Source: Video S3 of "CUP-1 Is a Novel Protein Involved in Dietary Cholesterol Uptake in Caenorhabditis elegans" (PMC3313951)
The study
C. elegans cannot make sterols and must take them from its surroundings. The authors study worms lacking the gene cup-1 (ZK721.1/tag-130), which encodes a predicted transmembrane protein with cholesterol-binding motifs. They compare them with wild type, with cholesterol added to the medium or in low cholesterol (none added, only traces mainly from the agar).

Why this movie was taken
It is part of the locomotion tests. Two panels: left, wild type (N2); right, cup-1(gk245), a deletion covering the promoter and first exon. Both were grown in low cholesterol and recorded with food (label '+ food'). No fluorescent marker; worms appear dark on a pale plate. In the speed assays, about twenty worms were placed in a 12 cm² area and filmed through a stereomicroscope at 3 frames per second for 8-10 min; it is not stated that this food recording used exactly the same setup. Playback is ten times real speed. No clock or scale bar is visible in the frames supplied.

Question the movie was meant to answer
How do wild-type and mutant worms grown in low cholesterol move when food is present, and do they differ?

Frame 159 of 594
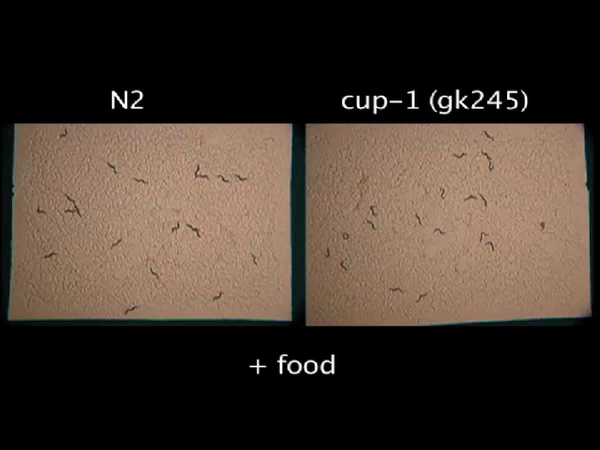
Each worm crawls by passing bends along its body: excitatory cholinergic motor neurons contract body-wall muscle on one side while GABAergic neurons relax the other, and the wave pushes against the agar. Food tunes this circuit. In well-fed wild type, dopaminergic neurons that sense bacteria by touch slow crawling, and other signals, including serotonin and the peptide PDF, shift worms between local dwelling and longer roaming. Sterol is needed in small amounts, mainly as a precursor of hormones such as dafachronic acids, and perhaps in some membranes. If CUP-1 helps worms take up or distribute scarce cholesterol, its loss could alter nerve, muscle or feeding state; the test is whether that changes movement on food.

Both strains have produced sizeable worms despite low cholesterol, with roughly 17 to 20 scattered across each plate. Most wild-type worms hold shallow, wave-like bends, and a few touch or overlap. Many mutants also hold crawling-type bends, so gross body bending is not lost, but one is closed into a ring and another is tightly curled. These could be omega turns, used to reorient, or held coils. One frame gives posture, not speed, so it cannot yet show whether the strains differ in movement.

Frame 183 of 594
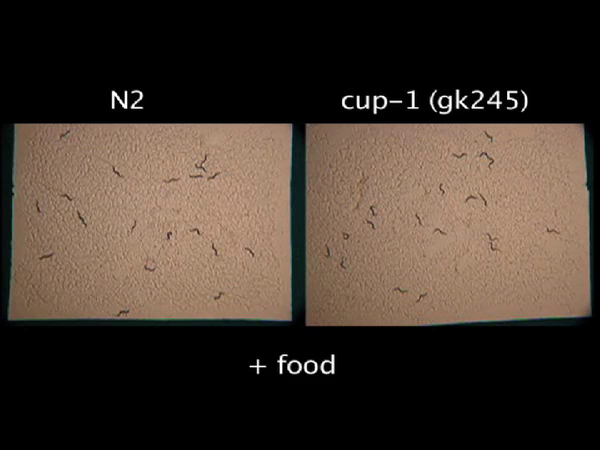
The strains now differ in how far they travel: several wild-type worms turn body bends into forward progress, while most mutants hold their place and posture. Some wild-type worms advance one to two body lengths. Two that lay together crawl apart, and another curls into a loop, probably to reorient. Food therefore does not stop them, though about half shift less than half a body length, as expected if wild type also dwells on bacteria.

Nearly all mutants keep almost the same bends. The ring-shaped one stays closed throughout, which fits a held coil better than a brief omega turn. The tightly curled one, however, opens into a crawling shape and shifts by over half a body length, and two neighbours also reposition. Mutant muscle can thus still drive bending and some displacement, arguing against general paralysis.

Propulsion may be started less often or sustained poorly, through stronger food-induced dwelling, a quiescent state, or weaker motor drive. These frames cannot separate these causes, nor show that cholesterol shortage is responsible.

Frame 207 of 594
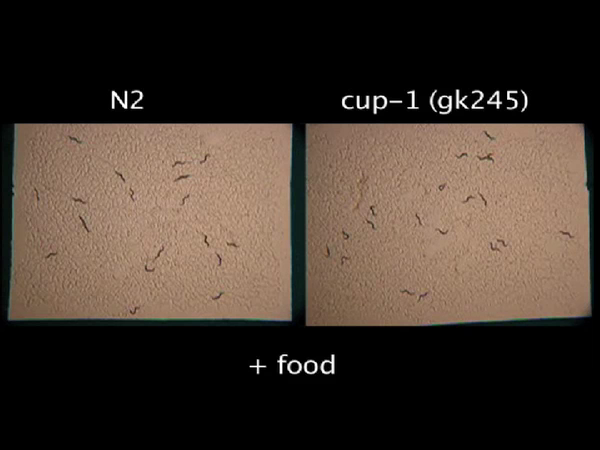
Wild-type worms keep linking body waves into travel and use deep bends to change course. One tightly folded worm opens out and crawls about a body length away, the fold-then-go sequence expected of an omega turn. Another climbs roughly two body lengths across the lawn, and two crawl together and overlap. Not all progress: the looped worm opens, then hooks again almost in place, and a few hardly move.

Most mutants stay within a body length of where they were, yet several bend. One curls, loosens and curls again on the spot, and others change shape with little displacement. The worm farthest from the group advances about a body length, so the propulsive wave can still be produced. The ring-shaped mutant partly opens into a hook, so its coil was long-lasting, not fixed.

Muscle contraction and relaxation therefore persist; what seems scarce is sustained forward drive. Stronger dwelling or weak motor coordination could each explain this, and the same worms off food would help separate them.

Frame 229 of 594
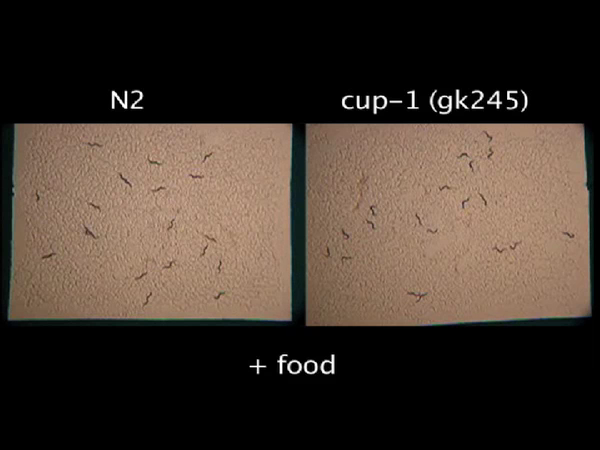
Wild-type worms keep combining forward runs with sharp reorientation. The worm nearest the lower edge of the lawn closes from a hook into a tight fold, opens, and crawls off in an extended wave, consistent with a completed omega turn. Two pairs cross or touch and then separate, while the uppermost worm travels more than a body length. At least three others barely move, so food holds some wild-type worms in place too.

Mutant behaviour is mixed. Roughly half, including most of the left-hand cluster, keep nearly the same place and posture. However, the worm that had repeatedly curled on the spot now opens into a crawling wave, an overlapping pair separates, and one of two neighbours advances about a body length. These mutants can thus exit a coil and restart propulsion, which favours infrequent or short bouts, probably from stronger dwelling or quiescence, over a fixed muscle defect. Weak motor drive remains possible.

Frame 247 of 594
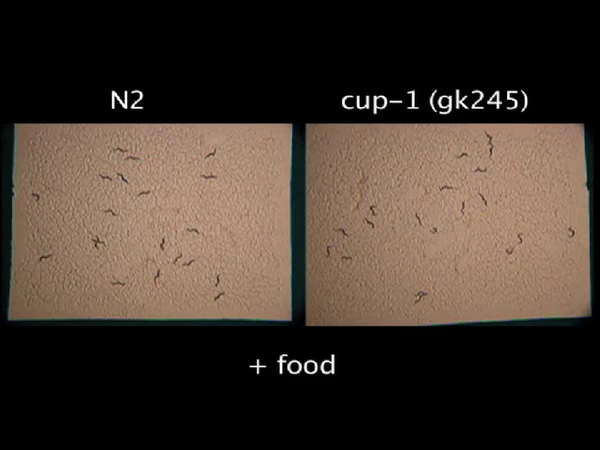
Wild-type worms again turn body waves into travel, and most advance about a body length or more. Two in the upper lawn crawl toward each other and nearly meet. One slides out from alongside a partner and moves clear, while another pair stays crossed. A few, including those near the lower right and left edges, shift little, so food still holds some in place.

Mutants bend more than they travel. One in the upper group folds into a hook and reopens on a new heading about half a body length away, consistent with a turn. Two neighbours meet and both curl, one in mid-lawn tightens almost into a ring, and the outermost hooks on the spot. Most of the left-hand cluster barely changes.

Active curling argues against quiescence in these worms, since other work describes quiescence as halted movement. Dwelling, with its frequent turns, or poor coordination of the wave fits better. The still mutants could be quiescent or weakly driven.

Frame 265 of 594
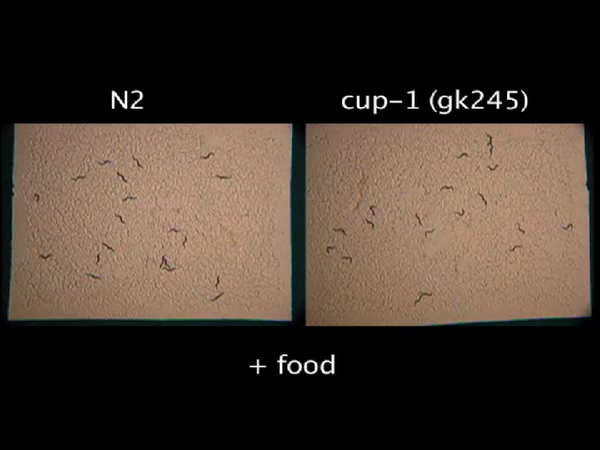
Wild-type worms keep propelling themselves past and around one another. The two that were approaching in the upper lawn overlap, slide by and separate on their own headings, and the long-crossed pair also parts. Lower down, three converge until they overlap. The N2 form of the neuropeptide receptor NPR-1 is known to favour solitary feeding [PMC6224195], so this is probably a chance meeting. A few, including the pair near the lower right edge, hardly move.

Several mutants release deep bends without then travelling far. The near-ring in mid-lawn closes, then opens into a crawling shape almost in place. The two curled neighbours unfold and shift by about half a body length, and the outermost hook opens. The upper worm that had just turned now crawls on by nearly a body length, and of two crossed worms lower down, one slowly slides past the other. Most of the left-hand cluster stays put.

Muscle on the bent side can therefore relax, so these coils are not permanent contractures. A turn can also be followed by a run, but one slower than wild type's, which fits dwelling or a body wave that propagates poorly.

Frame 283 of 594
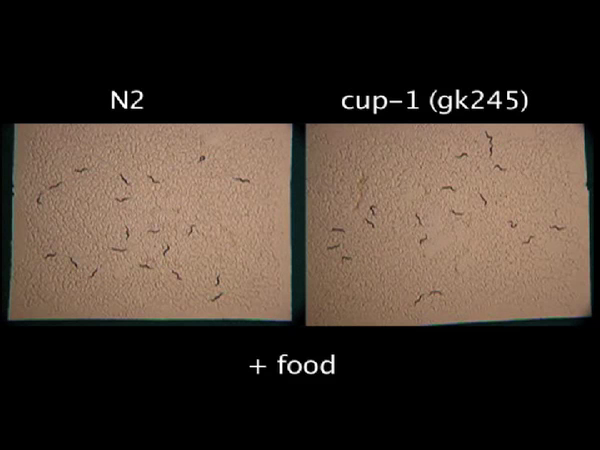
Wild-type worms disperse after contact, each sustaining its own body wave. The three that had converged part in different directions, about a body length or less each, which supports a chance meeting over clumping. Two upper worms travel more than a body length toward the left edge, and two lower ones pass each other. The uppermost worm folds into a tight ball late in the interval, probably starting an omega turn, though its exit is not yet visible. The lower right pair still barely moves.

In the mutants, some worms now travel slowly but steadily. The outermost unhooks and shifts over half a body length, and another on that side advances about a body length while its neighbour curls. The lower crossed pair draws apart as one worm keeps crawling in its original direction, and the upper worm that had turned adds nearly another half length. Most others, including much of the left-hand cluster, hold position, with small bends in a few. The wave can thus propagate and be kept up, so a uniform propagation failure is less likely; the low speed fits weak drive or the slow movement of dwelling.

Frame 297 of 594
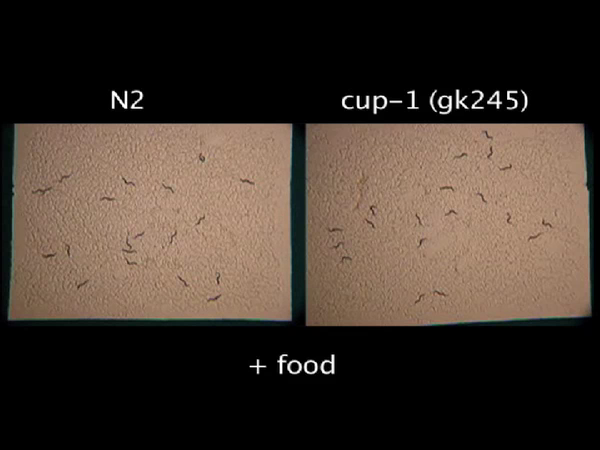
Wild-type worms keep crawling, and their paths now bring several together: four in mid-lawn converge to within about a body length, some touching, while neighbours move away. Two near the left edge overlap, with a third coming up behind. Whether these groups last would test the chance-meeting reading. The uppermost worm partly unfolds into a hook, then winds into a tight ball almost in place, so the turn it began earlier is not yet complete; this could be one deep turn made in two steps, or repeated turning. Coiling without travel is therefore not unique to mutants. The lower right pair still barely shifts.

In the mutants, bending continues with short displacements. Two end-to-end worms at the top separate, a curled one toward the outer side opens with little travel, and the outermost moves inward by over half a body length. Most of the left-hand cluster holds still. The difference thus lies in how many worms drive themselves forward and how fast, more than in the ability to bend, probably a shift toward dwelling or weaker motor drive.

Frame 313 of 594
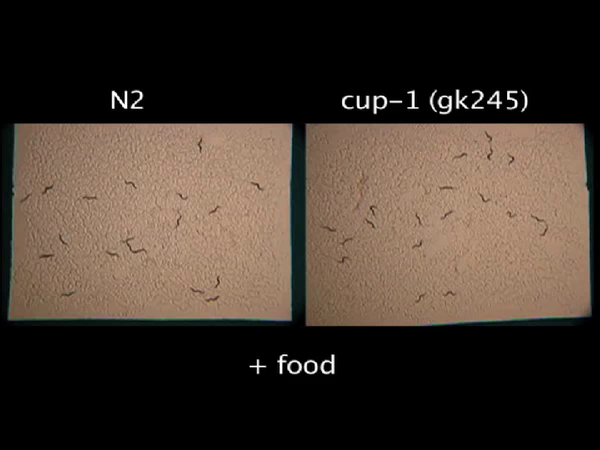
Wild-type worms turn most body waves into travel, and the uppermost now uncoils, extends and crawls about a body length away. Its deep turn, from first fold to release, took about twenty frames and ends in an exit, as an omega turn does, although it closed twice. Near the left edge, one of the two overlapping worms crawls ahead and separates, while the third catches up with the other and comes to lie along it. One worm leaves the mid-lawn group while the others stay in contact, which only partly supports chance meeting. The lower right pair remains nearly still, even as another worm arrives beside it.

Most mutants rebend within a body length. One on the outer side curls tightly, then reopens almost in place; two outermost worms shift and meet end to end. In the left-hand cluster, three worms reorient or shift by about half a length while two hold still, so not all of this group is quiescent. Low displacement with active posture changes still fits dwelling, or weak forward drive.

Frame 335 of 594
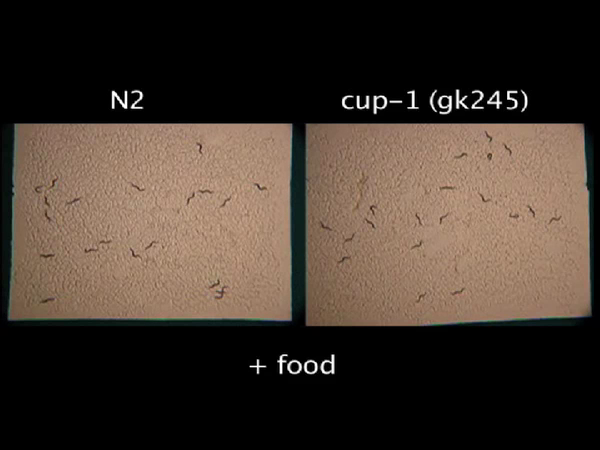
Wild-type worms sustain their body waves through contact and leave on separate headings. The three touching worms in mid-lawn part, and the fourth stays clear, so this group was transient, favouring chance meeting over clumping. Nearby, one worm redirects and two run a body length or more. Near the left edge several worms gather, and the one lying along its partner slips out. At the lower right, the newcomer crawls about a body length and overlaps the lower of the two long-resting worms; that one rebends and its partner hardly moves, so contact does little to rouse them. The uppermost rebends almost in place.

Among mutants, the two outermost separate, one by about a body length, and an upper worm makes a similar or shorter shift. Another at the top draws into a tight ring and is still closed at the end, too recently to tell a turn from a held coil. Most others barely change. Bending without a lasting run still fits dwelling or weak forward drive; the still worms could instead be quiescent.

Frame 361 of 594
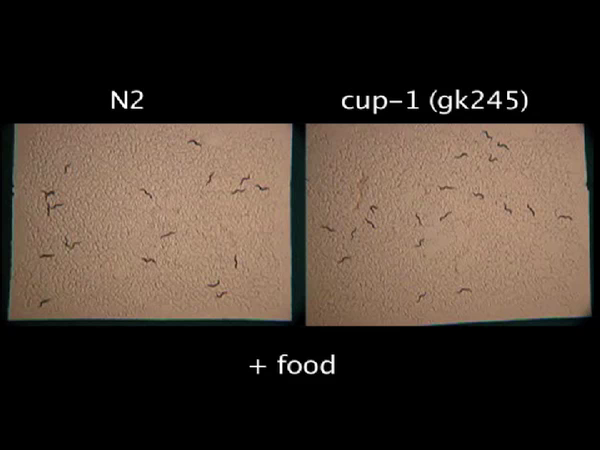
Wild-type worms keep turning body waves into directed runs, and many cross a body length or more of lawn. From the lower right contact, one worm crawls out and away by more than a body length while the other two only rebend; followed through the overlap, the leaver is probably the passing newcomer, so the two long-resting worms remain in a local, dwelling-like state. In the upper right, one turns off on its own heading and two travel outward, brushing past each other. Two lower worms advance toward the left and end up overlapping. The left-edge gathering loses one worm and gains another, an exchange that fits chance traffic better than stable clumping.

Among mutants, the tight ring opens into a crawling shape almost in place after about 17 frames closed, somewhat longer than the wild-type ball seen earlier, and no run follows. Its muscle could thus release the bend. The outermost and one other worm on that side shift by just over half a body length while the worm between them stays, and most others rebend slightly or hold still. Short displacement with reversible bending still fits dwelling or weak forward drive, without separating them.

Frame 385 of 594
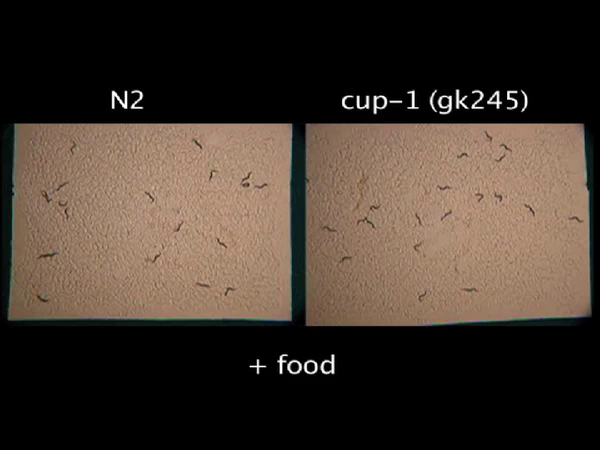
Wild-type worms still make runs, and contact does not hold them, but the group as a whole slows: the typical worm covers about half a body length here, against nearly one in the preceding intervals, probably because more of them dwell. The overlapping lower-left pair parts: one worm crawls about two body lengths up to the left-edge gathering, while the other heads down until it meets a worm lying below. An upper-left worm and one from the lower right each advance more than a body length. In the upper right, three converge; the outer one draws back out, and another closes into a tight loop, perhaps starting a turn, with no exit yet visible. The upper-central worm barely moves.

Mutants make a few runs at low speed. In the left-hand cluster, one worm advances about a body length and meets its neighbour, so restarting is possible even there. Another approaches a neighbour by a similar distance and both hook, while the outermost shifts outward by somewhat less. Most others hold position. Competent but slow propulsion continues to fit dwelling or weak drive, and quiescence in the still worms remains possible.

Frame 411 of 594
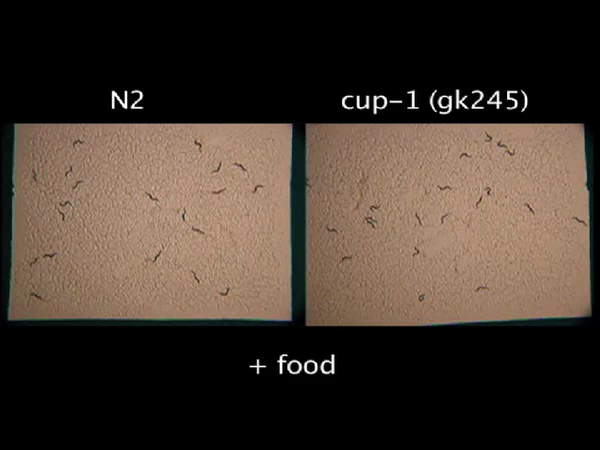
Wild-type worms convert reorientation into travel again. In the upper right, the looped worm whose exit was unseen now opens and the converged group breaks up: one worm runs inward by more than a body length while another moves off separately, consistent with a completed turn. The left-edge gathering also thins, with two worms heading up the lawn, one going outward and two staying in contact, which again favours chance traffic over clumping. In the lower right, a nearly straight worm hooks and sets off on a new heading. Two or three others, including the upper-central worm, still barely travel.

Mutants mostly redirect their bends. Two hooked neighbours open and touch after shifts of up to about a body length, and two in the left-hand cluster come to lie side by side. A lower worm closes into a small ring and stays closed, while one nearby shifts by roughly half a length. Most others hold position. The difference in sustained travel persists, still fitting dwelling or weak forward drive.

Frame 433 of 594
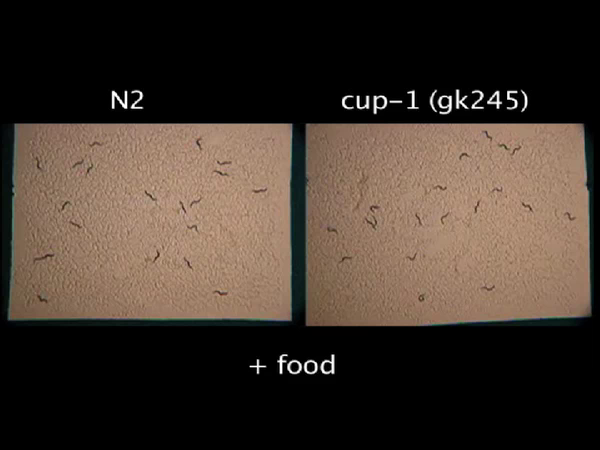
Some wild-type worms keep sustaining body waves long enough to cross the lawn. One from the upper right runs inward by about one and a half body lengths and stops beside another worm, while most of the upper-left worms advance about a body length. In the left-edge pair left in contact, one crawls clear and the other rebends in place, again showing that contact does not hold them. In the lower right, the worm that had set off keeps to its new heading for another body length, while its hooked neighbour straightens but travels little. Wild type also dwells: the upper-central worm folds and reopens on the spot, and two mid-lawn worms barely move.

Among mutants, the two touching worms part and the outermost shifts inward, each by less than a body length. A lower hooked worm opens with about a half-length shift. The small ring stays closed throughout, more like a held coil than a quick omega turn, and most of the left-hand cluster is still. The active mutants' small, slow shifts still fit dwelling or weak drive; the motionless ones could be quiescent.

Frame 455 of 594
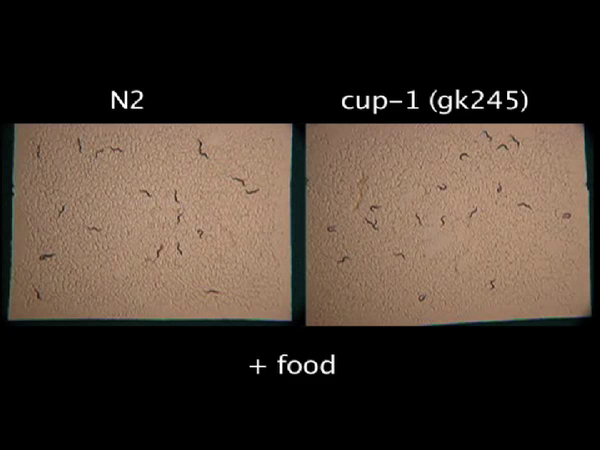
Wild-type worms keep turning body waves into displacement, and meet and pass rather than settle together. Two upper-right neighbours part: one crawls over a body length to the worm above, the other about a length to meet the outermost worm. The worm above closes into a tight ball and quickly reopens almost in place. A mid-lawn pair touches, slides and ends nearly end to end, while the worm below folds into a loop with no exit yet. Three upper-left worms each advance roughly a body length.

Most mutants deepen their bends with little travel, although one between the left-hand cluster and the lower ring crawls most of a body length. A lower worm closes, then reopens on a new heading about half a length away, as in a brief turn, yet the small ring nearby remains shut throughout. The outermost curls closed and another on the left hooks nearly shut. Because both brief and prolonged coils occur, muscle release is possible but probably delayed in some worms, perhaps through altered motor signalling. Most of the left-hand cluster stays still. Dwelling alone does not readily explain the prolonged ring.

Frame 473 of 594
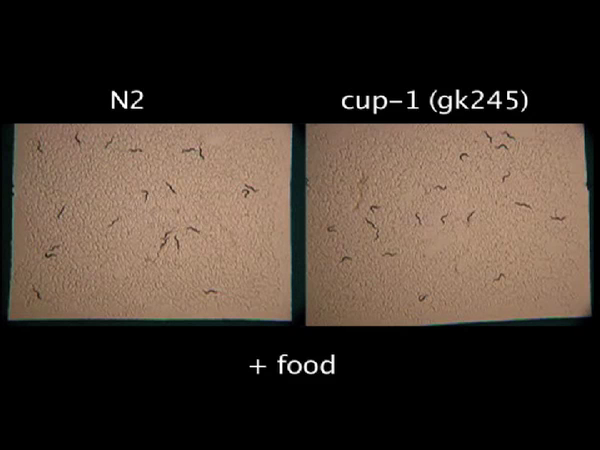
Wild-type worms keep turning bends into runs. The nearly end-to-end mid-lawn pair moves apart in opposite directions, one worm crawling over a body length to join a neighbour below, and the looped worm beside them opens and advances by about half a length, fitting a turn with a modest exit. A worm nearer the left reorients and travels over a body length, and one of the touching upper pair slides across the other and has just come free. Two right-hand worms meet and overlap, while those near the bottom barely shift.

Mutants now release several coils. The outermost unwinds into a crawling wave and moves inward by about half a length, a mid-lawn hook opens almost in place, and the long-closed small ring finally loosens to a hook. Its muscle was therefore not locked, though release was slow, perhaps from altered motor signalling. Two others advance most of a body length, one of them keeping the direction of its previous interval, while most of the left-hand cluster hardly travels. Propulsion can thus be kept up but is slow, which fits weak drive, or dwelling, better than an inability to sustain a bout.

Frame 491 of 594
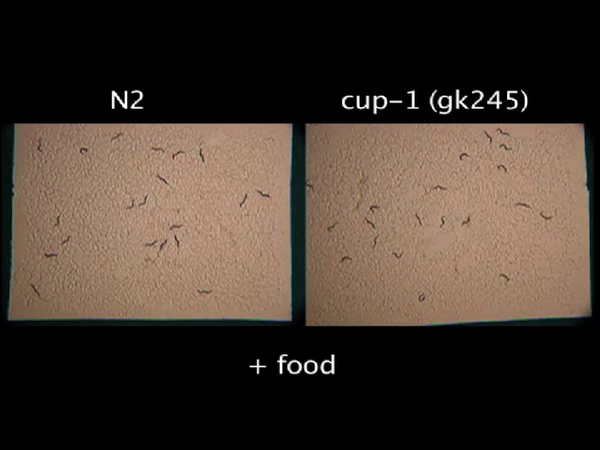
Wild-type worms keep food encounters brief by sustaining the body wave afterwards. The overlapping right-hand pair separates, one worm leaves the left-edge pair, and the two that lay together in mid-lawn pull apart, again favouring chance contact over clumping. Another mid-lawn worm crawls more than a body length to join that group, and one to its left covers about one and a half. Not every bend yields travel: an upper-left worm shifts less than a body length and closes into a small ring with no exit yet, while those near the bottom barely move.

In the mutants, the slowly released small ring draws most of the way closed again on the spot, so its loosening was temporary. This fits repeated coiling, perhaps from biased motor drive to one side, better than a turn leading into a run. The outermost worm advances inward by most of a body length, and an upper one shifts about half a length into a hook. Most others hold position, so low displacement could still reflect dwelling, quiescence or weak drive.

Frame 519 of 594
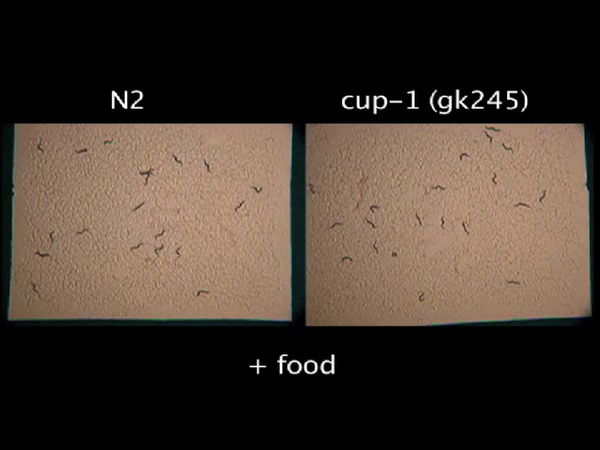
Wild-type worms keep running between encounters: three upper mid-lawn worms converge from different sides and overlap, two of them after crawling about a body length or more. Whether they part will again test chance meeting. The nearby lower pair touches, then separates as one worm runs up into this group, and two left-side worms advance by roughly a body length. The small upper-left ring opens, refolds into a tight ball and reopens almost in place, so its turning has yet to yield a run. The lower mid-lawn group mostly rebends locally, as expected of dwelling.

Among mutants, the outermost reorients and moves over a body length, while an upper hooked worm opens and advances by somewhat less. A left-side worm quickly folds into a tight ball and stays closed, whereas the recurrent lower ring finally loosens into an S without travelling. Opposing bends in that S show both muscle sides can contract, weakening a fixed one-sided bias. Most others hold position, so the plate mixes slow movers with nearly stationary worms, which dwelling, weak drive or both could produce.

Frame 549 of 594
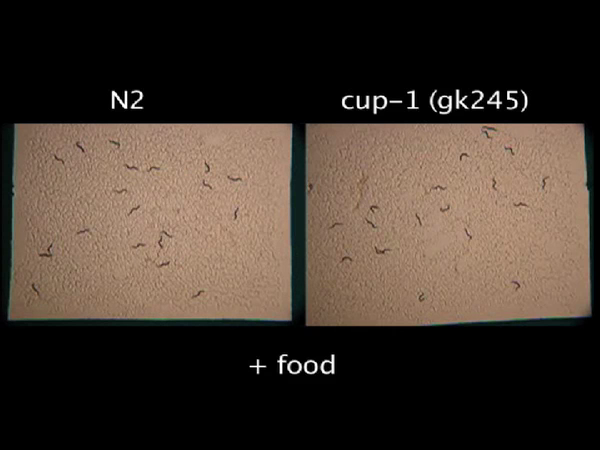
Wild-type worms use sharp folds as steering steps within travel. The three overlapping worms separate: two slide apart while the third crawls off, loops and reopens on a new heading, so this group too was transient, again favouring chance meeting. Two upper-left worms each close into a tight ball within moments of each other and quickly open. One then crawls over a body length, consistent with a completed omega turn. A right-hand worm folds briefly during an inward run, and another covers more than two body lengths past a neighbour that hardly moves. The worm near the bottom mostly rebends in place.

Among mutants, the left-side ball opens early and that worm ends touching its neighbour after about a body length or less, so this coil was brief. A mid-lawn worm hooks after a similar shift, and the outermost moves by about one length. The recurrent lower ring stays loosely bent on the spot, and most of the left-hand cluster is still. Coils can be released, but movement after them is slow, still fitting dwelling or weak drive.

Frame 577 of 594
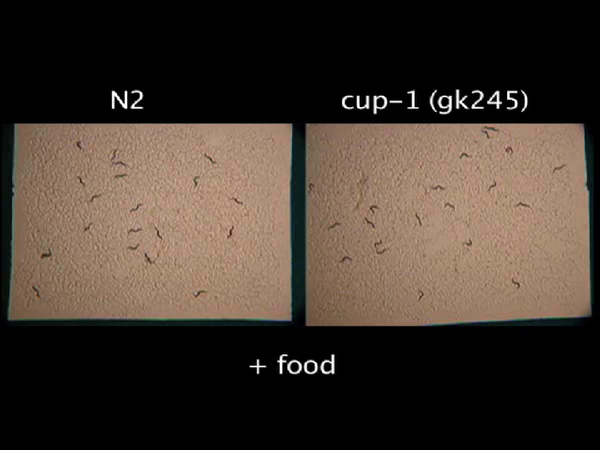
Wild-type worms keep one direction of wave propagation going long enough to cross the lawn. Two at the upper right run past each other in opposite directions, each by about two body lengths or more, and three others on the left and in mid-lawn travel about as far. One upper worm hooks, reorients and crawls down to join two more sliding alongside each other; this new contact is still unresolved. The left-edge pair stays together, and several worms, including those near the bottom, barely travel, so dwelling continues beside roaming.

Mutants again bend more readily than they travel. A mid-lawn worm closes into a ring and soon reopens nearly in place, another shifts by less than a body length and curls tightly, and an upper one hooks on the spot. The worm of the recurrent lower ring tightens its bends again, then opens into a much straighter shape without leaving, so its curling is reversible but recurring. Only the outermost clearly runs over a body length. This still fits dwelling or weak drive; the still left-hand worms could be quiescent.

